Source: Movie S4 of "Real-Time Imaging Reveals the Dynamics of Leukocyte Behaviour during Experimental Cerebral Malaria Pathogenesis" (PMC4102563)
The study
The authors film leukocytes in brain surface vessels of living, anaesthetised mice infected with Plasmodium berghei ANKA, by two-photon microscopy through an open-skull window.

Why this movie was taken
It is the isotype-control recording of a set in which labelled antibodies were injected to identify the green cells. The mouse is an infected MacGreen (c-fms-GFP) mouse with neurological signs (day 7). GFP (green) marks myeloid cells: mainly monocytes and granulocytes in the circulation, also perivascular myeloid cells. An Alexa647 isotype antibody was given i.v. one hour before; antibody signal is shown red to orange in the companion movies. Blue is second harmonic signal from collagen fibres. White lines delineate blood vessels. Single x-y plane, 150 frames. The printed clock runs 0 to 14.9 s, but the methods state 1 frame per second. The printed scale bar is 100 µm, but the stated 300 µm field would make it about 60 µm; both calibrations are uncertain.

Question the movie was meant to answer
Is there any antibody signal on the green cells, and how do these cells behave over the recording?

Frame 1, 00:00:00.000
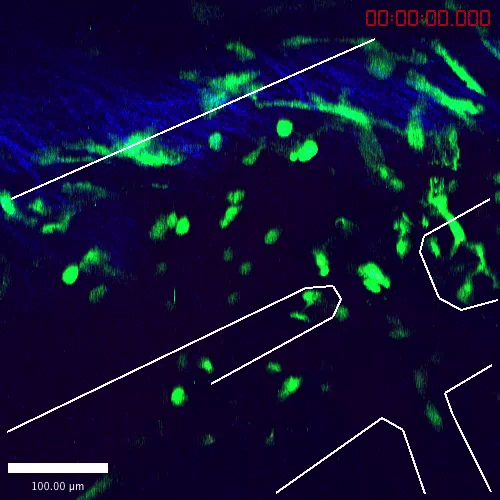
The system is a network of brain surface vessels, probably venules, in a mouse with cerebral malaria. A broad trunk below the collagen-rich meningeal border opens into branches separated by wedges of tissue. Normally, blood carries monocytes and granulocytes through such vessels with few stopping. In this infection, work elsewhere shows that activated endothelium displays adhesion molecules such as ICAM-1 and VCAM-1, which capture leukocytes.

GFP reports c-fms promoter activity, so it marks myeloid cells without separating monocytes from granulocytes. Many compact, round to oval GFP+ cells already lie within the outlined lumen, singly and in small clusters. Their sharp outlines suggest that many are arrested or slow, since cells in free flow would smear or be missed, but one frame cannot prove adhesion. They would be about 10 µm wide with the 300 µm field, a more plausible leukocyte size than the printed bar gives. Long and branched GFP+ cells along the collagen and at the tissue wedge on the trunk's far side are probably perivascular or meningeal macrophages.

The isotype antibody tests whether these cells, which carry Fc receptors, bind or engulf IgG nonspecifically. No antibody signal is evident on them here. The following frames will test which cells stay, crawl or detach.

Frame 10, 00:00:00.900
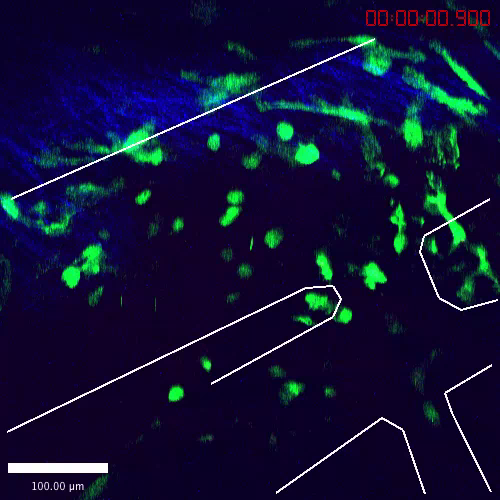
Most of the intravascular GFP+ cells hold their places, so firm attachment to the vessel wall is now better supported than slow drift. The paired cells in mid-trunk, the round cell near the collagen and the cells in the lower branch keep their positions within a few micrometres through ten frames, about 9 s at the stated frame rate. Blood would sweep away unattached cells in that time.

A second population is mobile. Two elongated GFP+ profiles in a V appear beneath the collagen-rich border for two frames and then vanish; they are probably passing cells, their shape perhaps distorted by scanning during motion. Thin slivers in the lumen are probably cells in fast flow. A trio in the trunk becomes a pair and another cell appears nearby, suggesting detachment and capture, although movement through the single focal plane could also explain this. The brighter cell at the branch tip carries the same ambiguity.

The elongated cells along the collagen stay put, as expected of resident macrophages. No isotype antibody signal is evident on any GFP+ cell.

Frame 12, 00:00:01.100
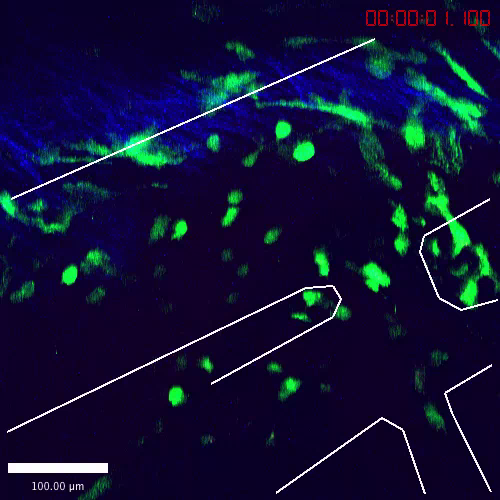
Most GFP+ cells stay arrested over these two frames, about 2 s at the stated rate, while a few others pass through the lumen. The mid-trunk pair, the two round cells beneath the collagen and the lower-branch cell barely shift, so their adhesion is resisting flow. In contrast, one round cell appears beside the branched perivascular cell for a single frame and is then gone, too brief for firm capture. An oval cell in the trunk near the collagen is just as brief: its site was empty a second earlier and is empty a second later, so it was probably a passing cell.

The branched cells in the tissue wedge brighten while a resident-type cell at the collagen dims. GFP content cannot change in seconds, so the tissue probably moved slightly through the focal plane, perhaps with breathing or pulse. The fading of the branch-tip cell therefore probably reflects depth, which weakens reading its earlier brightening as capture. No isotype antibody signal is evident on the GFP+ cells.

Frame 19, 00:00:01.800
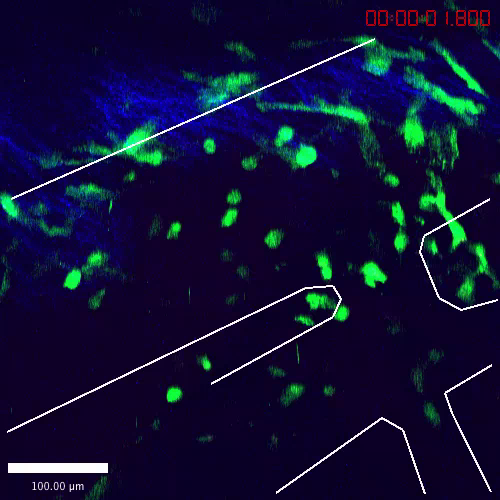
The arrested GFP+ cells stay attached for another 7 s or so, while the tissue carrying them moves repeatedly through the focal plane. Two cells below the mid-trunk pair fade, brighten and fade twice, each time in the same places. Collagen and the resident-type cells change in step with them, which ties the flicker to depth rather than to the leukocytes. Similar views return every few frames but without a fixed period, as breathing or pulse would appear when sampled only once per second. Detaching cells would not keep returning to the same sites, so these two are probably held on the wall at a different depth. This weakens my earlier suggestions of detachment and capture, and the branch-tip cell's renewed brightening is probably also depth.

Flow continues past the attached cells: an elongated cell lies beside the mid-trunk pair for one frame, and brief thin slivers in the lumen are probably faster cells. No attached cell clearly crawls. No isotype antibody signal is evident, so nonspecific IgG binding or uptake remains undetected.

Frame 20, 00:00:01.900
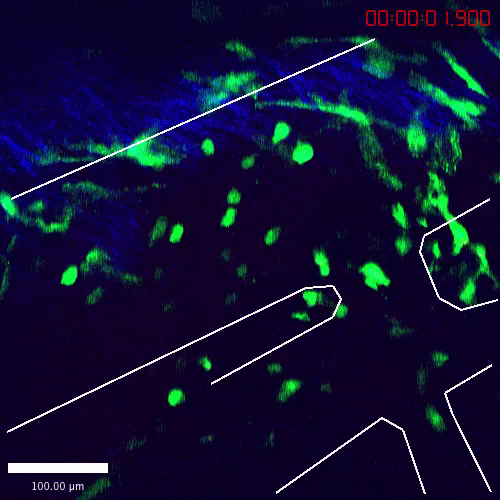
The arrested GFP+ cells keep their hold for about another second, while the moving tissue brings a slightly different depth into focus. The mid-trunk pair stays in place. The faint partner of the round cell upstream or downstream of it (flow direction is unknown) brightens, as expected of a cell attached at another depth. Other attached cells shift by only a few micrometres, in different directions in different parts of the field. Motion during the line-by-line scan explains this better than crawling.

The new depth shows more of the resident-type cells' shape: a curved cell near the collagen sharpens, and its neighbour shows a thin extension. Processes cannot grow that far in a second. Although they fall inside the drawn outline, these cells probably lie in or around the vessel wall, as perivascular macrophages do.

A small round cell below the border and a thin sliver disappear; the sliver was probably a passing cell, but the round cell may only have left focus. No isotype antibody signal is evident.

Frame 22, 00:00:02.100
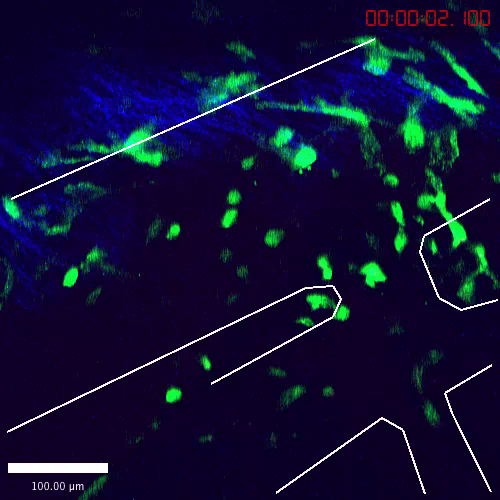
An attached GFP+ cell now lets go: the round cell beneath the collagen border, which has held its site since the start of the recording, about 20 s, is gone within a second. Its neighbours under the collagen stay in view, and the site is still empty in the next frame, so detachment is more likely than lost focus. In the frame where it vanishes, another round cell appears beside the attached cell left of the mid-trunk pair, roughly 40 to 70 µm away, and is gone a second later. That could be the same cell carried off by flow, though a different passing cell cannot be excluded.

The other attached cells keep resisting flow. The mid-trunk pair holds its place, and the two cells below it brighten and then fade at their own sites, again fitting attached cells carried through focus.

Small GFP+ dots appear at the edge of the larger round cell near the collagen, first on one side and then another. They could be blebs or cell fragments, but scanning a moving tissue could also produce them. Its neighbour now overlaps collagen signal, so it probably sits near the wall. No isotype antibody signal is evident.

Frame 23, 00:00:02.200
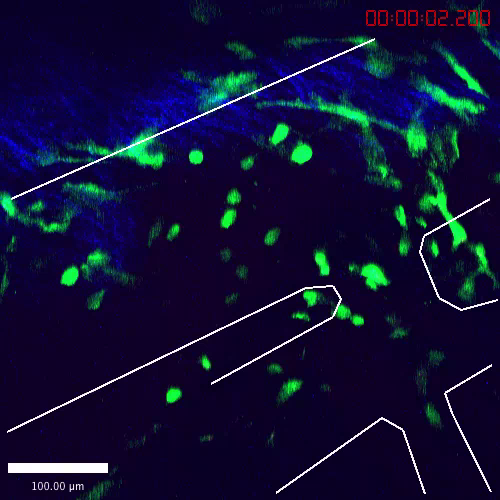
A new GFP+ cell enters view in the lumen just below the collagen border while the arrested cells keep their hold. It is compact, bright and round, with nothing at that site about a second earlier. A cell in fast flow would be stretched or smeared during the scan, so this one is probably slow, perhaps rolling or briefly tethered, though a cell carried into focus would look similar. Whether it stays will help decide. A small round cell also appears beside the branch-tip cell, where tissue motion makes arrival harder to judge.

The mid-trunk pair and lower-branch cell stay put. The resident-type cells near the collagen show more of their processes, again too quickly for growth, so the focal depth has probably shifted. The larger round cell now has a smooth edge, so its earlier dots were probably scanning artefacts rather than blebs or fragments. No isotype antibody signal is evident.

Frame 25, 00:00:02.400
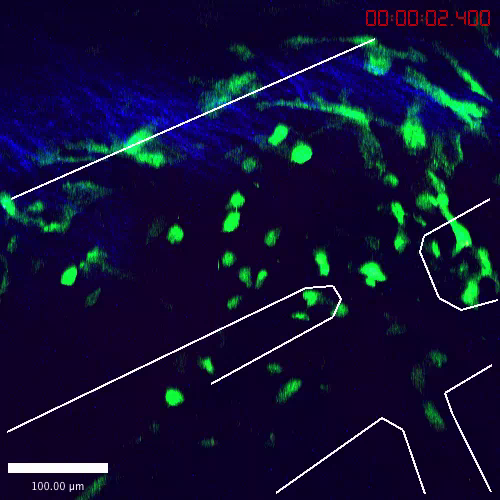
The new GFP+ cell below the collagen did not settle: it is gone within about a second, while attached cells near it look almost unchanged. Focus drift alone would probably have altered them too, so this cell was more likely rolling or briefly tethered before flow took it away. The small cell beside the branch-tip cell disappears at the same time, and another small round cell sits beside the far-left attached cell for one frame only. These short stays suggest that contact with the vessel wall often fails to become firm arrest.

The arrested population persists. The two cells below the mid-trunk pair brighten again at their usual sites, in keeping with depth changes, while a small elongated cell beside them is new and could be either an arrival or a cell carried into focus. A thin strand now joins the pair, perhaps a membrane tether, but scanning during motion could draw it. No isotype antibody signal is evident on the intravascular cells.

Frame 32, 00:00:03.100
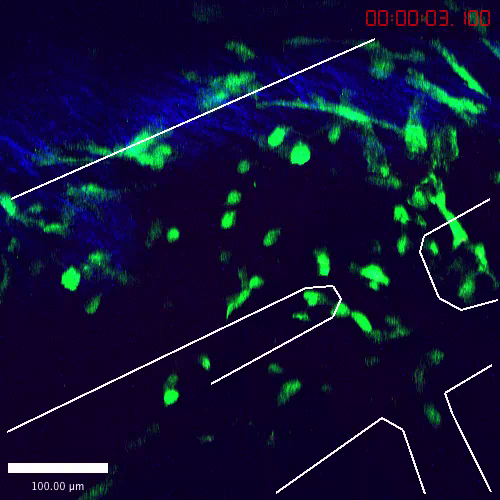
Several GFP+ cells pass through or briefly touch the vessel wall during these 7 s or so, while the arrested population stays attached. Three or more compact cells show up in the trunk and beneath the collagen for a single frame, then vanish. The focal depth then closely matched the previous view, where their sites were empty, so they were probably passing or briefly tethered, not attached cells brought into focus.

At the junction beyond the branch tip, an elongated GFP+ cell has kept nearly the same place for three frames, about 2 s. It could be newly captured, although work so far shows that such stays are often brief. Below the mid-trunk pair, a stretched profile newly reaches toward the branch wedge. It could be a moving cell drawn out by scanning, or neighbouring cells overlapping; one frame cannot establish crawling.

The small elongated cell noted there earlier came and went, so it was not clearly a lasting arrival. No isotype antibody signal is evident on intravascular cells.

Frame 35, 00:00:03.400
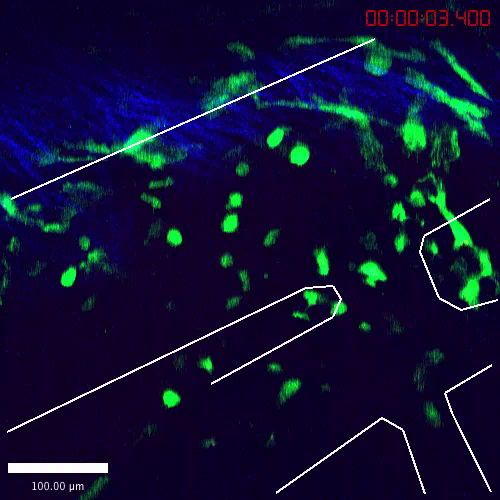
Two GFP+ cells that might have been captured do not stay, so brief contact still seems more common here than firm arrest. The elongated cell at the junction beyond the branch tip is gone within about a second, leaving only a small, dim profile nearby. The stretched cell reaching toward the branch wedge vanishes in the same step, while the dim cell beside it stays. That favours a moving cell drawn out by scanning over slow crawling.

Two short, elongated GFP+ profiles now lie beneath the large resident-type cell at the collagen. They resemble the V seen early on, so they could be passing cells or one cell drawn twice as it moved during the scan; a return to the same focal depth is also possible.

The mid-trunk pair stays attached, and the two cells below it brighten again at their usual sites, as does a cell in the tissue wedge, probably through another depth shift. No isotype antibody signal is evident.

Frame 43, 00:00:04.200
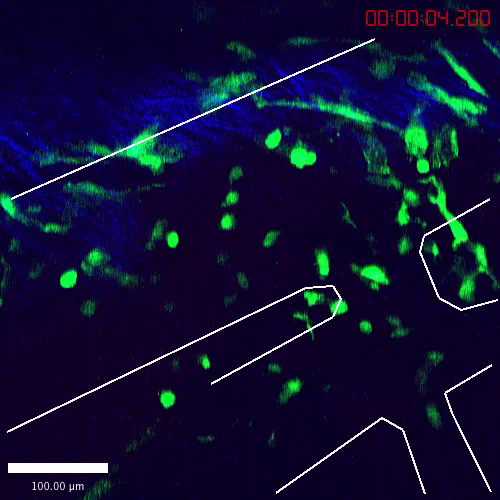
A GFP+ cell now makes the most convincing transition from movement to arrest so far. It enters beside the upper end of the branched perivascular cell, at a site empty a few seconds earlier, shifts a few micrometres over about 2 s, then rounds off and holds its place for about 3 s more. Slowing before stopping fits rolling followed by firm adhesion, which elsewhere depends on selectins or VCAM-1 and then activated integrins; the molecules here are unknown, and the stay is still short. A second compact cell, just beyond the branch tip, holds for the whole 8 s or so and may be another recent capture.

Most other contacts fail. Midway, several compact cells appear in the trunk and lower branch, then are gone. A lobe on the large round cell near the collagen comes, goes and returns smaller, perhaps passing cells bumping into it. The V-shaped profiles also disappear.

The older cells stay attached, but not all are still. Since the start, the smaller round cell beneath the collagen and the cell left of the mid-trunk pair have each crept about 9 to 17 µm, while resident-type cells have moved by less than 1 µm. No isotype signal is evident.

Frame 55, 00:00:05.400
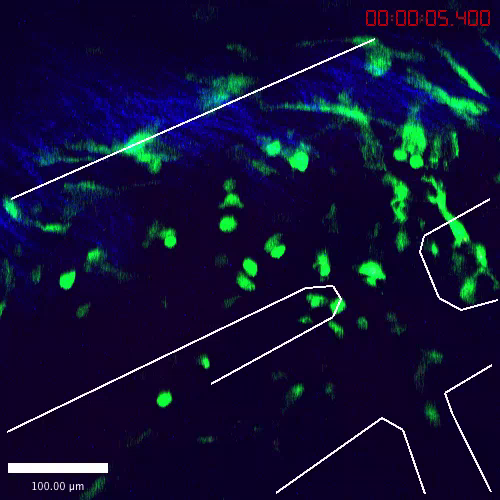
The recently captured GFP+ cell beside the upper end of the branched perivascular cell stays put for about 12 s more, shifting only with the moving tissue, so it has now resisted flow for about 17 s. A second round cell lies next to it in the latest frame; how long it will stay is unknown. The compact cell just beyond the branch tip also keeps its place throughout, so two recent captures are holding at once.

Other GFP+ cells keep arriving without holding. Elongated cells cluster by the large round cell near the collagen, then three line up beside the mid-trunk pair, and each group is gone within about 2 s. Two bright cells now touch dimmer attached ones below the pair. Attached leukocytes may slow passing ones, as in secondary capture elsewhere, although crowding in the lumen or one cell drawn repeatedly during the scan could give similar views.

The thin sliver in the trunk stays at one site but bends from nearly straight to S-shaped before blurring, perhaps an anchored process flexing in flow, or scan distortion. Older attached cells remain, and no isotype signal is evident on GFP+ cells.

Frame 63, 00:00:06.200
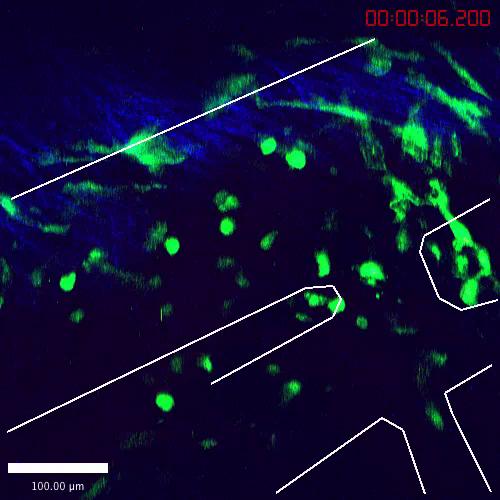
The GFP+ cell captured beside the upper end of the branched perivascular cell lets go. It and its new companion both vanish within about a second, while the large resident-type cell touching them hardly changes. Focus drift would probably have altered that cell too, so detachment is more likely, after a stay of about 17 s. Single round cells return close by for one frame each, and the site is empty now, so this may be a place where cells often contact the wall without holding. The compact cell just beyond the branch tip, by contrast, is still in place, so adhesion failed locally rather than across the field.

The two bright cells touching dimmer attached ones below the mid-trunk pair also leave at once, and the dim cells remain. Another cell later touches one of them, also briefly. Attached cells may therefore slow passing ones, but stable secondary capture is not seen.

The older attached cells persist. The wedge cells brighten and a neighbour shows a side branch too suddenly for growth, probably through a depth shift. No isotype signal is evident.

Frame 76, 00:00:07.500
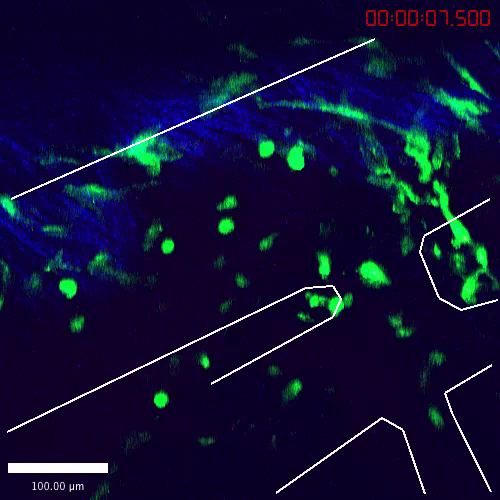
A GFP+ cell that had held for about 30 s lets go early in this interval: the compact cell just beyond the branch tip stretches toward the tip and is gone a second later, while the branch-tip cell beside it stays. It had held longer than any other recent arrival, yet its adhesion also failed.

About midway, the large round cell near the collagen gains a bulge that persists. Compact cells touch it in several of the few seconds before, so one of them may have stuck to it; a shape change of the cell itself is also possible. At about the same time the resident-type cell above the tissue wedge shows new side extensions and the wedge cells dim, in step with a gradual change in the collagen pattern, so for these a lasting depth shift explains more than growth. A cell that brightens in the junction beyond the branch tip, beside a dim one, may simply have come into focus.

In the latest frame, a GFP+ profile abruptly fills the gap above the branched perivascular cell. It is probably another cell touching that frequent contact site, since a macrophage process could hardly extend so fast. A dim cell also newly touches the branch-tip cell. The other attached cells persist, and no isotype antibody signal is evident.

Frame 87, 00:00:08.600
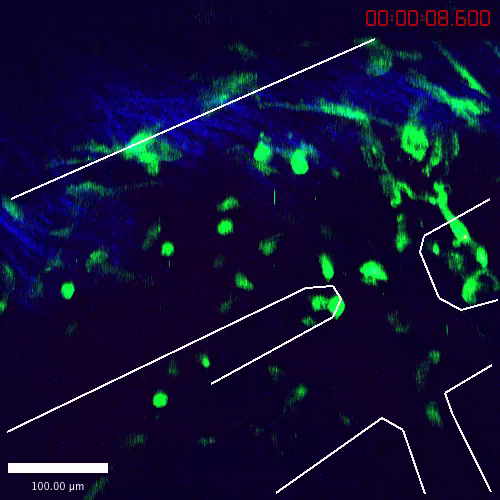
The firmly attached GFP+ cells outlast another 11 s or so of flow, while contacts beside them keep failing. The profile that filled the gap above the branched perivascular cell is gone within about 2 s, supporting a passing cell rather than a macrophage process. Midway, several compact cells appear for one frame beside the far-left attached cell, in the lower branch and at the junction, then vanish.

The smaller cell below that far-left cell fades to a dim trace while its bright neighbour barely changes. The trace keeps the same site frame after frame, so the cell has probably dropped out of focus rather than detached. The bright junction cell behaves alike: it dims, flashes back at its site midway and then dims again without vanishing, so depth explains it better than release.

Around the smaller round cell beneath the collagen, a dim, irregular profile appears late and persists for several seconds. The attached cell could be spreading, but nearby resident-type cells change their visible outlines too, so another depth shift exposing wall-associated material is at least as likely. No isotype antibody signal is evident on GFP+ cells.

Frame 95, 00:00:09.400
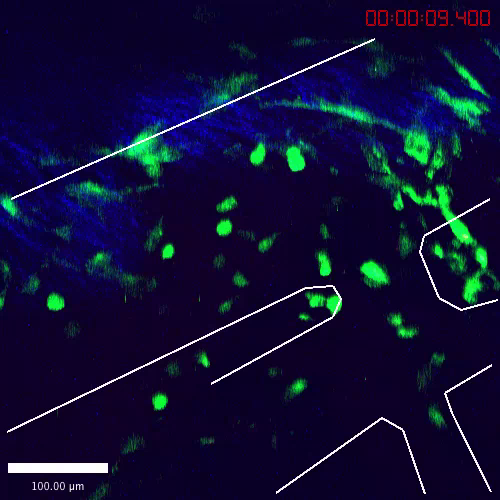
One long-attached GFP+ cell now gives way without leaving the wall. The far-left cell stays near its site for the first few seconds, then slides about one cell diameter within roughly 4 s. Neighbours barely shift, so tissue motion does not explain it. At about 2 to 4 µm/s, depending on the scale used, it moves too fast for ordinary leukocyte crawling, which elsewhere runs at about 12 µm/min for patrolling monocytes in microvessels (PMC5742122), and fits slow rolling, probably as some adhesive bonds fail under flow. Its path runs roughly along the trunk, away from the branches; if flow pushed it, blood drains from branches into trunk, as expected of a venule.

Two compact GFP+ cells are clear at the junction beyond the branch tip for about 7 s. They sit where dim profiles already lay, so better focus is more likely to have revealed them than fresh capture. Another round cell touches the branched perivascular cell for one frame.

The irregular profile around the smaller round cell beneath the collagen has vanished abruptly, which weakens spreading as its explanation. Most other attached cells hold. No isotype signal is evident.

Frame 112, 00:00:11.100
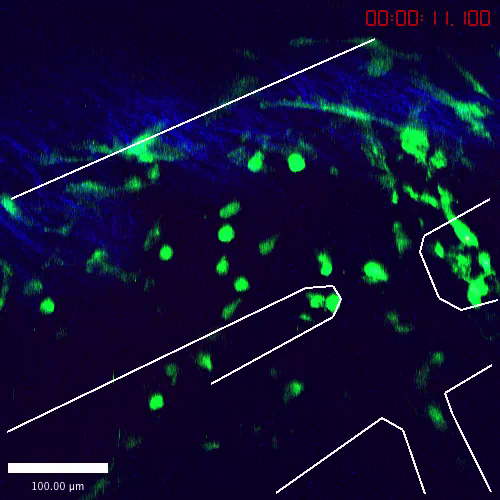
The sliding far-left GFP+ cell has been braked without leaving the wall, which suggests that new bonds replaced those that failed. It moves only about 5 to 8 µm further over roughly 17 s, depending on the scale, far slower than its earlier slide. Part of that is tissue motion, so it is either nearly arrested or crawling.

Midway, the large round cell near the collagen changes from elongated to round and stays round. The resident-type cells look alike before and after, so depth alone is an unlikely cause; the cell may have rounded up, or a neighbour touching it may have detached. Compact cells then appear nearby and in the trunk, and each group is gone within about 3 s, so contact still rarely becomes arrest.

The junction pair persists for most of the interval, then dims while the cells below the mid-trunk pair brighten at their usual sites. That favours focus over detachment and leaves their capture unproven. No isotype signal is evident.

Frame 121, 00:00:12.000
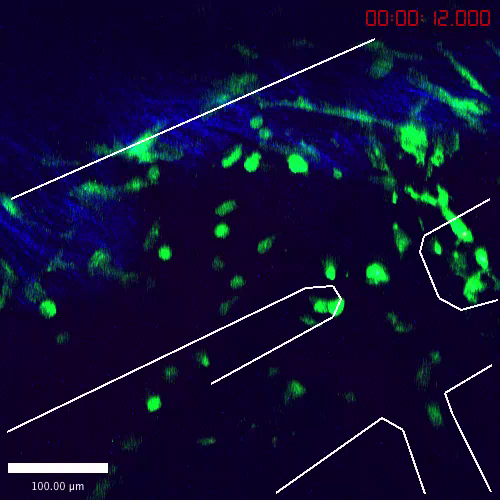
The infected vessels keep most of their arrested GFP+ cells through another 9 s or so, while passing cells touch the same stretches of wall without holding. The far-left cell that slid and braked stays within a few micrometres of its new site, so its bonds are holding.

About midway, the two cells below the mid-trunk pair fade and stay dim for longer than in their earlier cycles. Faint profiles remain at both sites, so a depth shift is more likely than detachment. A larger, bright GFP+ profile covers one of them for a single frame, probably a passing cell. A small cell beside the oval trunk cell and a compact group at the junction beyond the branch tip are equally brief.

In the latest frame, an elongated cell lies beside the smaller round cell and two round cells appear nearby within the collagen signal. They could be arrivals, but brighter collagen there leaves focus possible too. No isotype antibody signal is evident on GFP+ cells.

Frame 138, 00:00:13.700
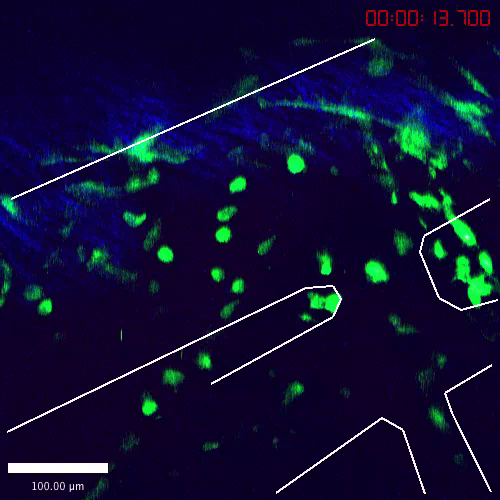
A long-attached GFP+ cell slips along the wall without letting go: the smaller round cell beneath the collagen creeps a few micrometres over the first 14 s or so, then slides about 10 to 15 µm toward the mid-trunk pair in the last 3 s. It can be followed from frame to frame in steps shorter than its own diameter, so the compact cell now nearer the pair is the same cell rather than a fresh arrival. At a few micrometres per second it is probably rolling slowly on weakened bonds, as the far-left cell did earlier. Its larger neighbour hardly moves, so tissue motion does not explain it.

Shortly before the slide, a burst of compact cells streams through the trunk past the far-left cell, apparently covering tens of micrometres per second away from the branches. The slide points roughly the same way, so flow probably pushes it. The elongated cell and the two round cells in the collagen signal are gone within about 3 s, so they were not lasting arrivals.

The two cells below the pair brighten again at their usual sites, confirming that their long dimming was not detachment. The far-left cell and most others hold, and no isotype antibody signal is evident on GFP+ cells.

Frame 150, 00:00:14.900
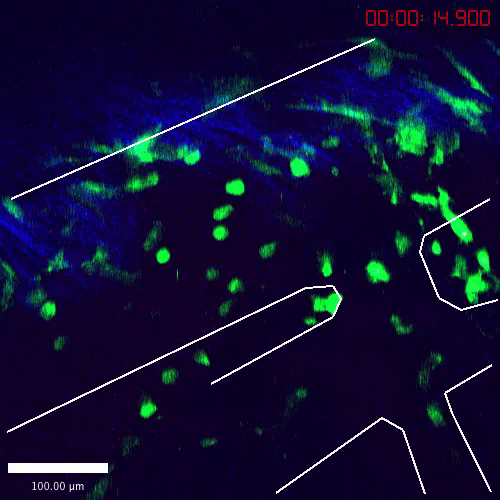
The sliding GFP+ cell is braked near the mid-trunk pair: it moves another 5 to 8 µm in the first 4 s, then holds for the remaining 8 s. New bonds probably replaced those that failed, so a cell can lose and regain firm adhesion here without returning to the blood.

Other contacts stay brief. A curved cell appears beside the pair and is gone within about 2 s. Then several compact cells, three of them in a row, appear together to one side of the pair and beneath the collagen, and vanish just as quickly while attached neighbours stay. A round cell now touches the resident-type cell at the collagen, too late to judge.

The mid-trunk pair and far-left cell remain attached to the end, but both have moved: across the recording the pair has crept about 13 to 22 µm and the far-left cell, mostly by its slide, about 24 to 39 µm. The vessels therefore contain a persistent but slowly shifting adherent population, sparse turnover and many failed contacts. No isotype signal is evident on GFP+ cells, so nonspecific IgG labelling was not detected in this plane, supporting specificity of signal in the companion movies under matched imaging settings.

